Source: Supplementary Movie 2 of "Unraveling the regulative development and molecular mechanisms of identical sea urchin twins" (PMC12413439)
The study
The authors separate the two blastomeres of 2-cell stage embryos of the sea urchin Hemicentrotus pulcherrimus, follow how each half develops, and test which cellular forces and signalling pathways shape the halved embryo and pattern its body axes.

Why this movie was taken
It is part of the work on the anterior-posterior axis, and looks at canonical Wnt/β-catenin signalling in a living halved embryo. The embryo was injected with mRNAs for β-catenin-Venus (taken to be the green channel) and membrane-TagRFP, which outlines the cells (taken to be magenta); the colours are not stated in the text. β-catenin-Venus shows where the β-catenin protein is; its presence in a nucleus is read as active canonical Wnt signalling. No inhibitor or knockdown is mentioned. There is a single panel of 60 frames. Frame interval, total duration, exact age, scale and embryo orientation are not given, and no clock or scale bar is visible in the first and last frames.

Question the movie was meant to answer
Where in the halved embryo is β-catenin found over time, and does it appear in nuclei, and if so when and in which cells?

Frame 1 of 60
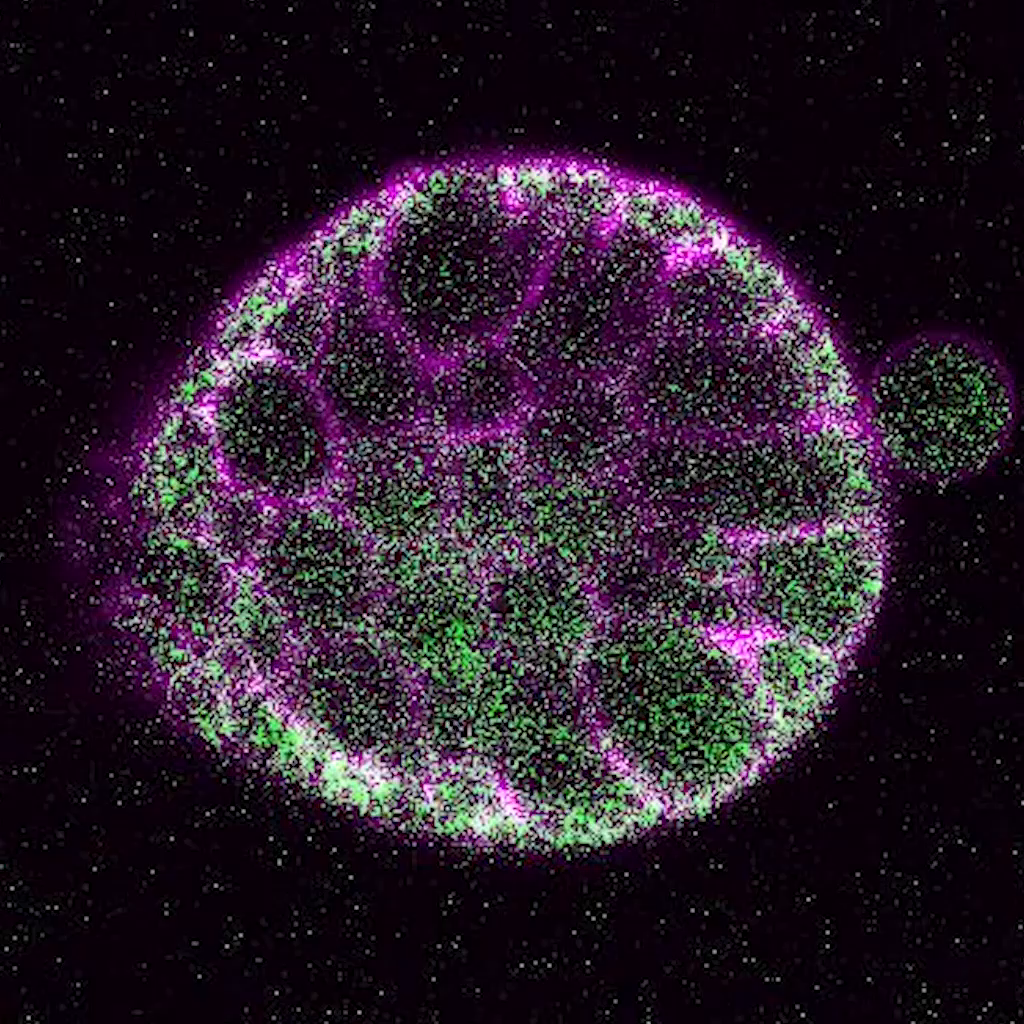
This is a living half embryo, grown from one blastomere of a two-cell sea urchin embryo, which must rebuild a whole body plan from half the material. A halved embryo grows as an open sheet that bends into a cup and closes into a sphere, as the authors describe for a companion movie, and they connect this movie to that closure. Its cells all carry injected β-catenin-Venus, and membrane-TagRFP outlines their borders. In intact sea urchin embryos, a destruction complex containing GSK3 and Axin degrades β-catenin in most cells (PMC8034878). At the vegetal pole, Dishevelled-dependent signalling blocks that degradation, so the protein enters nuclei and works with TCF to switch on endomesoderm genes, setting the posterior end of the axis. A separate pool sits at cell junctions with cadherin, so only nuclear accumulation counts as Wnt signalling.

The embryo has already cleaved into many closely packed cells of unequal apparent size, some rounded, perhaps for division. β-catenin-Venus is spread through cytoplasm and is stronger along the outer cell margins, where it overlaps the membrane marker, as expected of a cortical or junctional pool. It is somewhat stronger in cells on one side, including a large rounded cell, but no compact nucleus stands out above the noise. That bias could be early stabilisation, uneven mRNA inheritance or focal depth, and the vegetal pole cannot be assigned yet. A small membrane-bounded sphere outside is probably a detached cell or fragment.

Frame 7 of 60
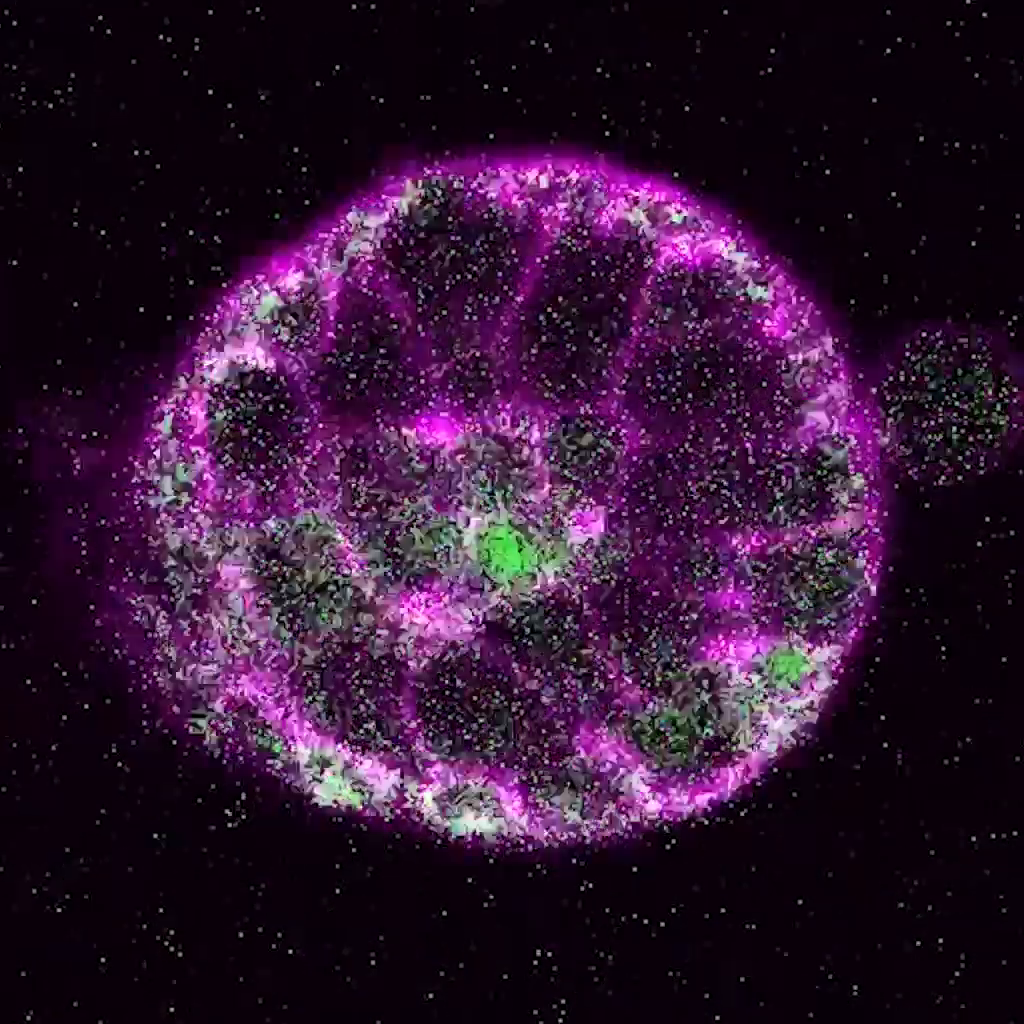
A few cells now appear to concentrate β-catenin in nucleus-sized compartments, the first candidate sign of active canonical Wnt signalling in this half embryo. In a small cell at the margin, beside the large rounded cell, a compact β-catenin-Venus signal emerges and persists over the last few frames. A brighter one appears abruptly in the central cell group only in the current frame, roughly twice as bright as that spot was a frame earlier, so a nucleus reforming after mitosis or moving into focus is as likely as rapid import. Neither coincides with a membrane-TagRFP border, which argues against junctional β-catenin, although no nuclear marker confirms the location.

Cells on the opposite side show no such spots, consistent with localised protection from the destruction complex. Diffuse β-catenin-Venus falls across the embryo, but also in the detached sphere, so bleaching or display scaling may contribute rather than degradation alone. The large rounded cell dims with them at first, then brightens again in the current frame as its round outline shrinks and loosens. It may be leaving mitosis, though no spindle or furrow is visible. The marginal cell may lie near the vegetal pole, but its lineage is unknown.

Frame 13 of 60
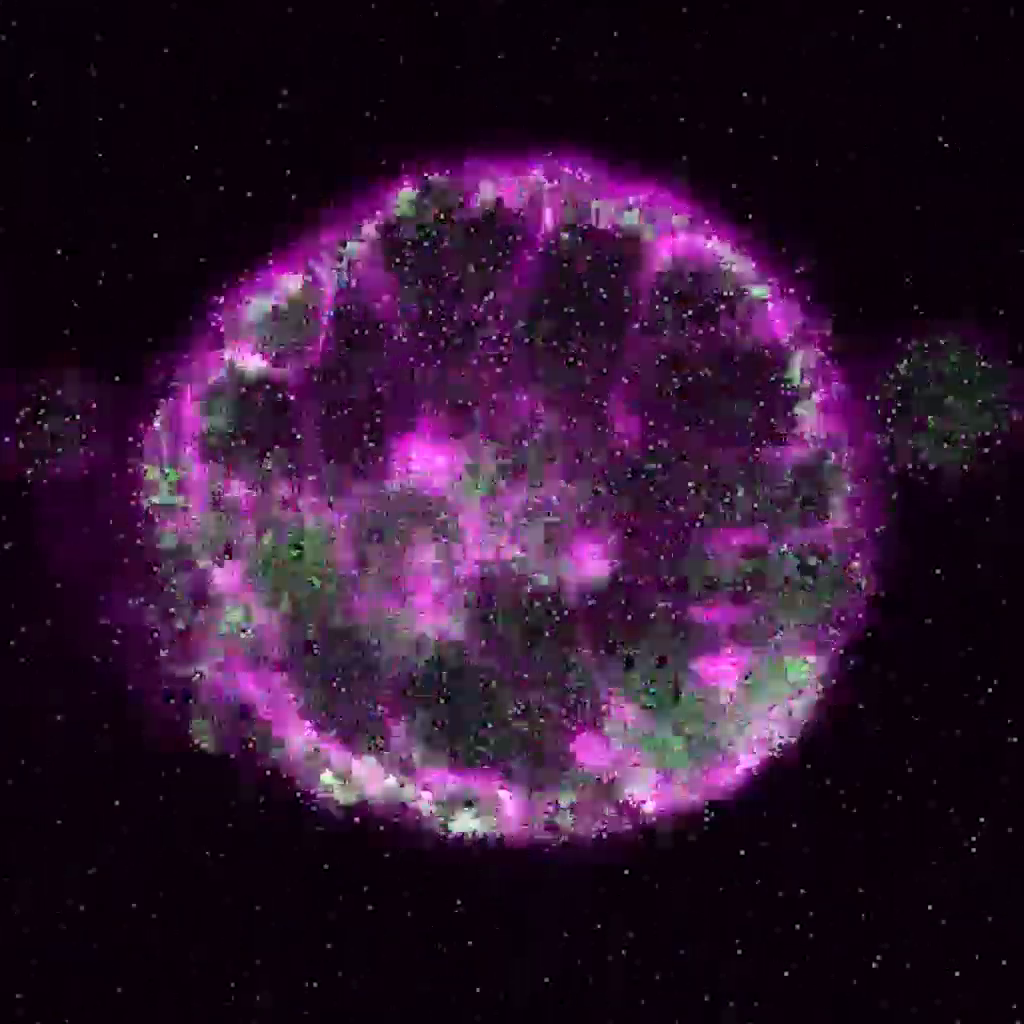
The half embryo has not built up a stable set of β-catenin-positive nuclei, and its two candidates behave differently. The central β-catenin-Venus spot is lost within one frame, while membrane-TagRFP outlines around it rearrange, bright membrane collects at the centre and a rounded cell profile briefly appears. That suggests cells dividing or shifting through the focal plane, so the earlier central spot is now weak evidence for Wnt signalling.

The small marginal cell does not lose its β-catenin. Its signal falls only by about a seventh from its peak, but it stops looking compact because the large neighbour, no longer round, fills with diffuse β-catenin-Venus until the two merge into one haze. If that neighbour was mitotic, β-catenin would be spread through it until its nucleus re-forms, but no spindle or completed cleavage is visible, and a change of focus remains possible. β-catenin stays relatively high in this marginal region while the wide cells on the opposite side stay dim, so the regional bias survives even without a clear nucleus. If the neighbour is leaving mitosis, a compact signal should appear inside it next.

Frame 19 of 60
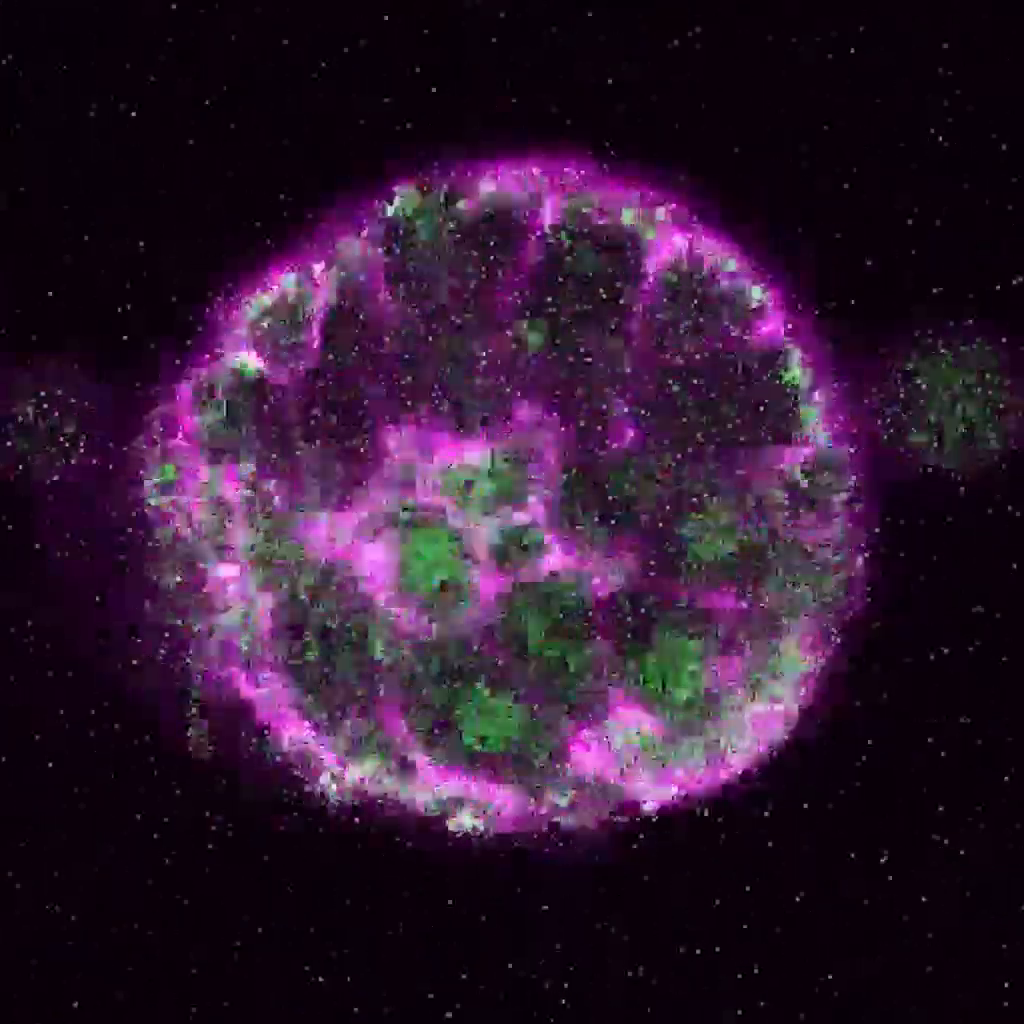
Β-catenin now accumulates in nucleus-sized compartments in several neighbouring cells, the strongest sign so far that this half embryo activates canonical Wnt signalling regionally. Within the diffuse haze of the formerly rounded large cell, β-catenin-Venus gathers into a compact signal over a few frames. It lies about two nuclear diameters inward from the earlier spot in the small marginal cell, so this is a new compartment and not the old one returning. A second marginal cell builds up almost in parallel, gradually, which looks more like import into re-forming nuclei than a focus jump. Weaker compartments appear in two adjacent cells.

A central cell gains bright signal more abruptly, just after membrane-TagRFP borders sharpen around it, so completed division or movement into focus are both possible. It does not occupy the place of the earlier central spot, so the two cannot be taken as the same nucleus.

Diffuse signal condensing in a cell that has just lost its round shape fits import after mitosis, although no spindle or nuclear marker confirms it. The wide cells opposite stay dim apart from one faint small spot, and the detached sphere changes little, arguing against a global brightness change. The positive side is probably vegetal.

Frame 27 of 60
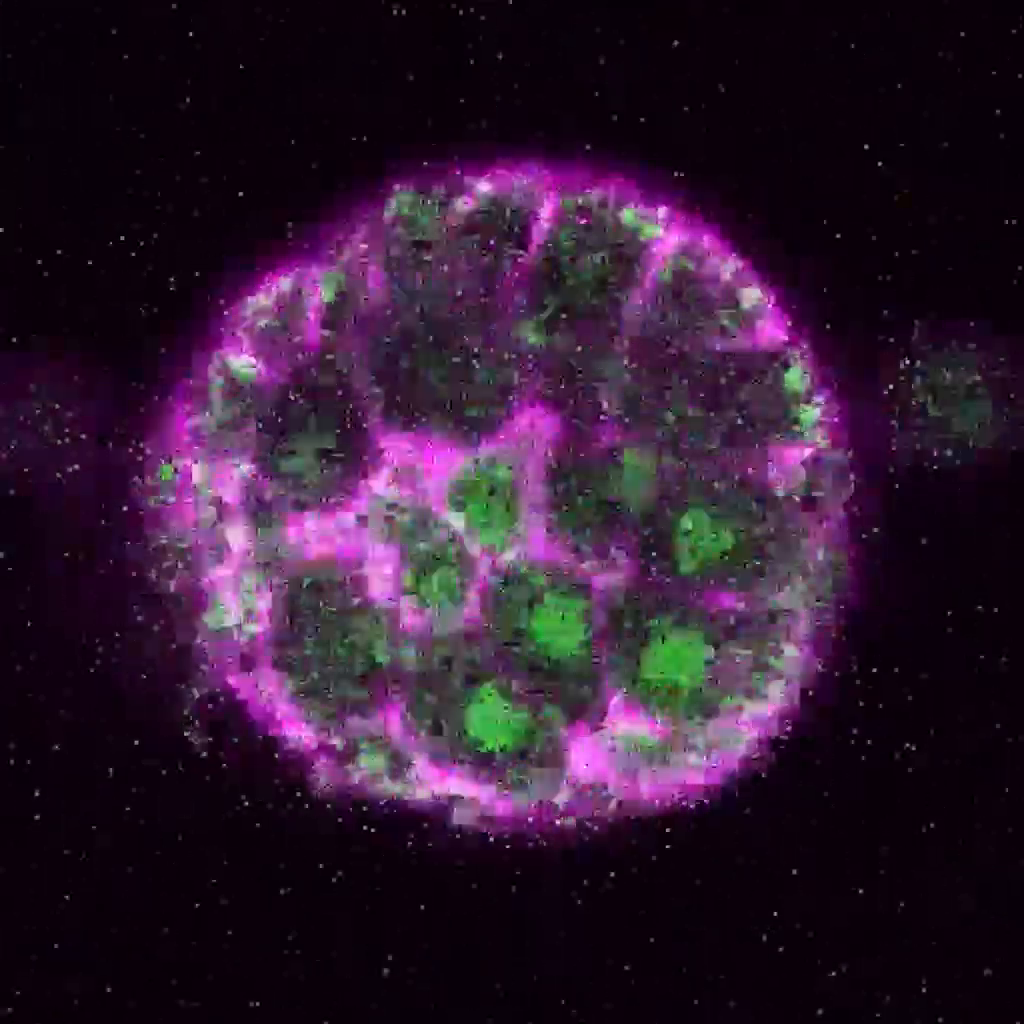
The half embryo now holds β-catenin in the nuclei of a connected group of cells, so canonical Wnt signalling is probably active across a territory rather than in isolated cells. Two marginal cells, the cell between them and the central group, and one farther along the same side all gain β-catenin-Venus steadily, and a weaker compartment is rising in the cell next to it. Their compartments become compact and stand out from dimmer cytoplasm, as expected when stabilised protein is imported and retained. TCF need not be what holds it: in another sea urchin, β-catenin-Venus with a mutated TCF-binding site still collects in vegetal nuclei (PMC11661853). The detached sphere dims meanwhile, so display scaling does not explain the gain. The embryo's outline is also drawing in slightly and becoming rounder, so the accumulation accompanies rounding of the half embryo, without showing that one causes the other.

The two small central cells are out of step. One loses its bright compartment to a cell-wide haze and regains only a weak, smaller spot, while its neighbour goes from haze to a clear compartment. Asynchronous cell cycles would do this, though I see no division and focus drift could contribute. Across the embryo, the wide cells show only faint patches, strengthening the vegetal assignment of the positive side.

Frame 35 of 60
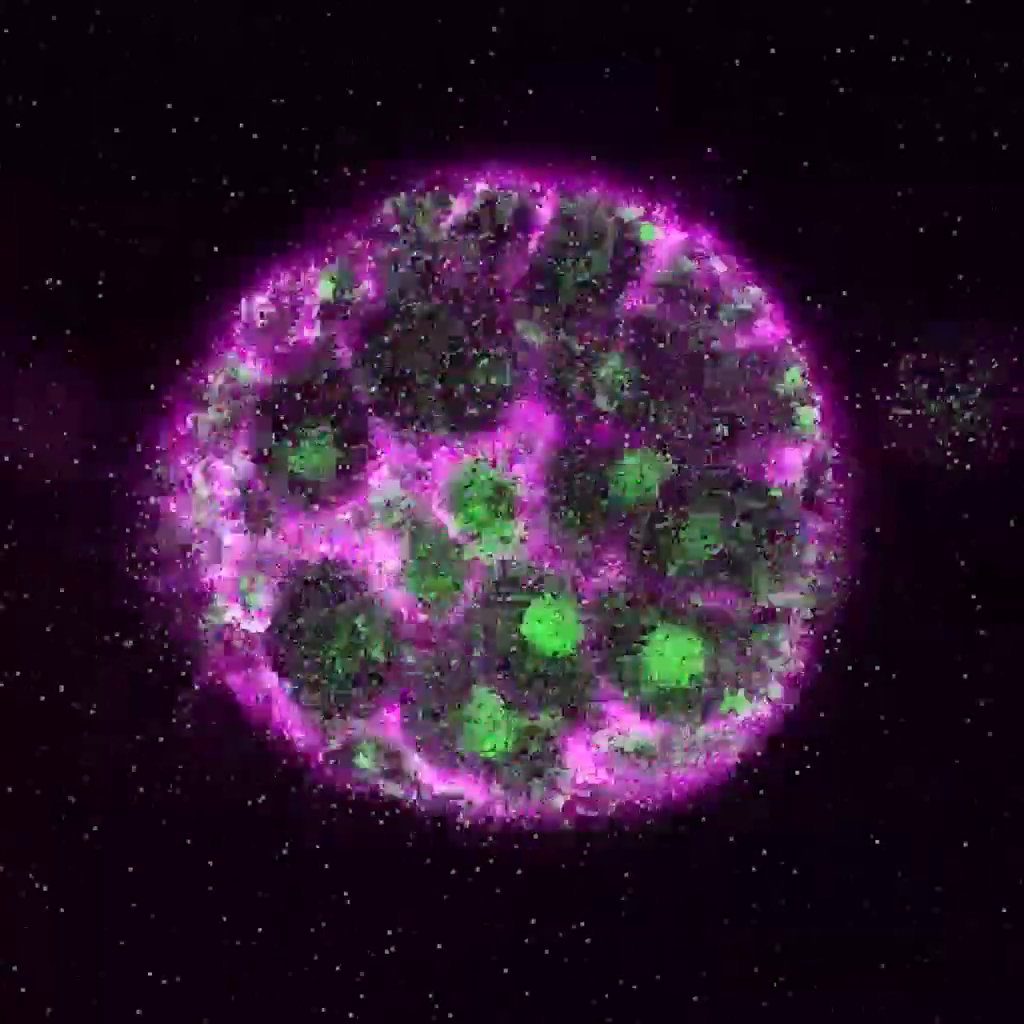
The half embryo keeps its strongest nuclear β-catenin in the same territory, but the level now looks graded rather than all-or-none. One marginal cell and the cell beside the central group brighten further, their compact β-catenin-Venus gaining nearly half again in contrast against dim cytoplasm, suggesting continued stabilisation and retention. The other marginal cell holds its level, so it now lags behind this core pair.

Farther from this core, neighbours change in opposite directions. The cell farther along the same side peaks and then weakens, while the cell next to it, and one on the flank beyond the central group, turn weak patches into clearer nucleus-sized compartments, roughly doubling their contrast. Opposite changes cannot come from global bleaching or scaling; asynchronous cycles, local β-catenin turnover or focal drift could explain them. I see no division.

A faint compartment also doubles in contrast in a cell among the wide ones, so the territory's edge is less sharp than I implied. It may reflect low signalling, or injected protein entering nuclei without it. The vegetal assignment still rests on the bright core.

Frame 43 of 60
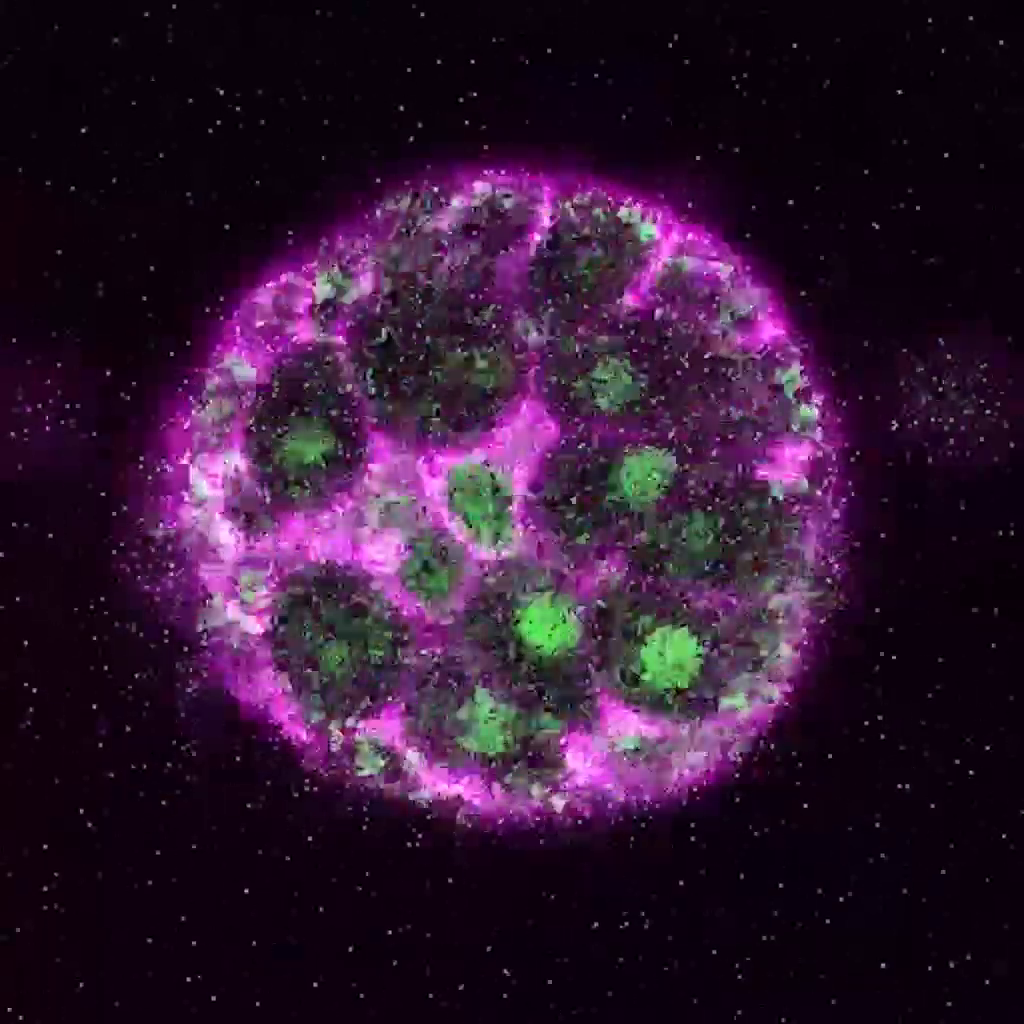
The half embryo holds its nuclear β-catenin pattern while its cells stay in place, with no division visible in this plane, so the differences between cells are probably not just a snapshot of asynchronous mitoses. The core pair, one marginal cell and the cell beside the central group, keep compact β-catenin-Venus at nearly constant brightness, consistent with stabilisation and import balancing loss.

The second marginal cell looks paler and patchier than the core, but its contrast against its own cytoplasm does not fall, because nucleus and surroundings dim together. There is no good evidence that it is losing signalling. The clearest divergence is farther along the side: one cell gains about a third in nuclear contrast while its neighbour keeps fading to a haze. Since the two lie side by side, local β-catenin turnover, or one nucleus leaving focus, explains this better than bleaching. Moderate compartments also hold on the flank and in a cell among the wide ones, supporting graded levels.

The two small central cells now have sharper membrane-TagRFP outlines, and their mottled β-catenin fills much of each narrow profile. I was too confident in counting them as nuclear-positive, because cytoplasmic or cortical protein could contribute.

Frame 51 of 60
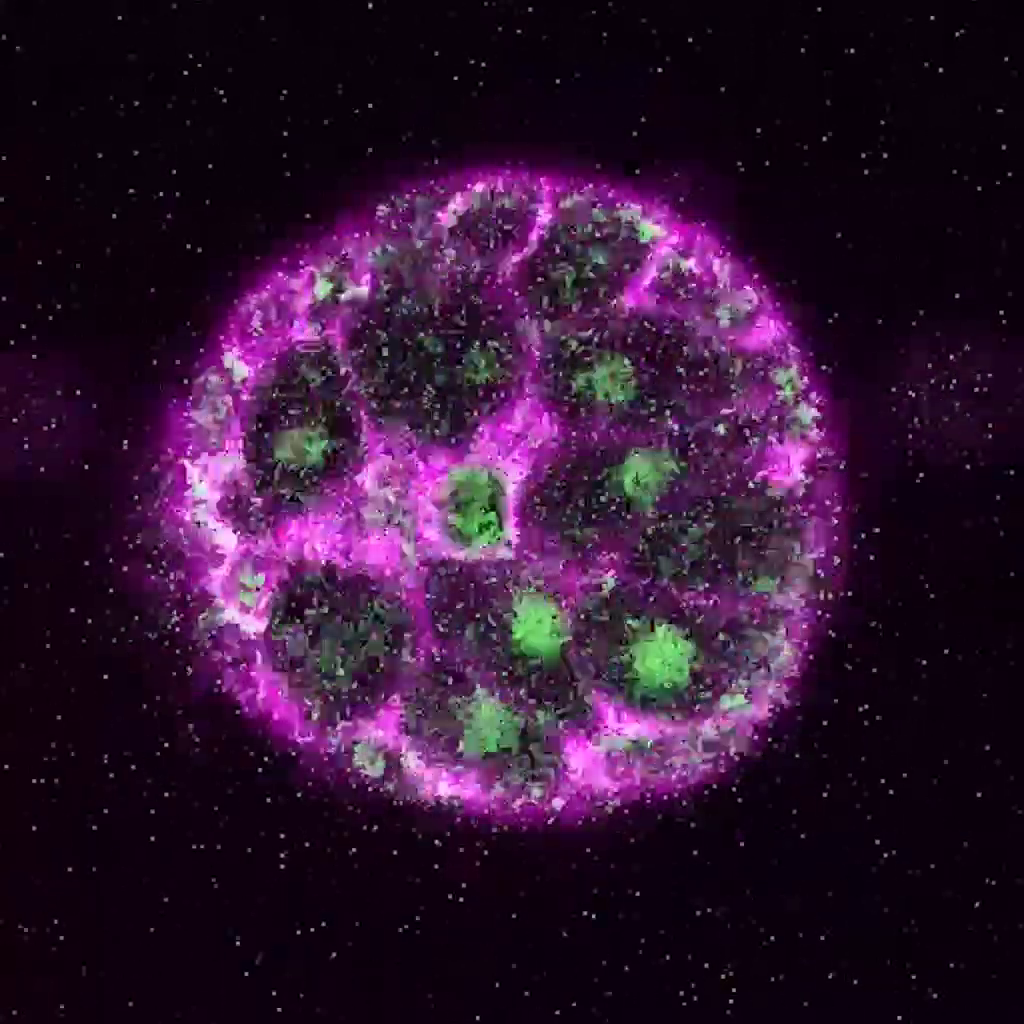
The half embryo keeps β-catenin in the nuclei of its core pair while the cells around the centre rearrange. The lower small central cell narrows over several frames and then disappears from the plane, and a membrane-TagRFP border now runs between its former neighbours, the cell beside the central group and the wide cell on the flank. Its upper partner stays and becomes more box-shaped, so a global focus shift is unlikely; probably the cell, or just its tip, slid out of the plane as neighbours pressed together. No division or death is visible, and its lost signal says nothing about Wnt.

In the cell beside the central group, the nucleus changes from round to slightly oval as its cell adjusts, yet stays bright, consistent with continued β-catenin stabilisation. Outside the core, the hazy cell on the side loses most of its weak compartment and the wide flank cell its faint patches, while a compartment in a cell among the wide ones, across from the core, becomes brighter. Nuclear β-catenin is therefore being lost in some cells and gained in others, not simply drawing back to the core, although local tilt could contribute. The second marginal cell holds its level.

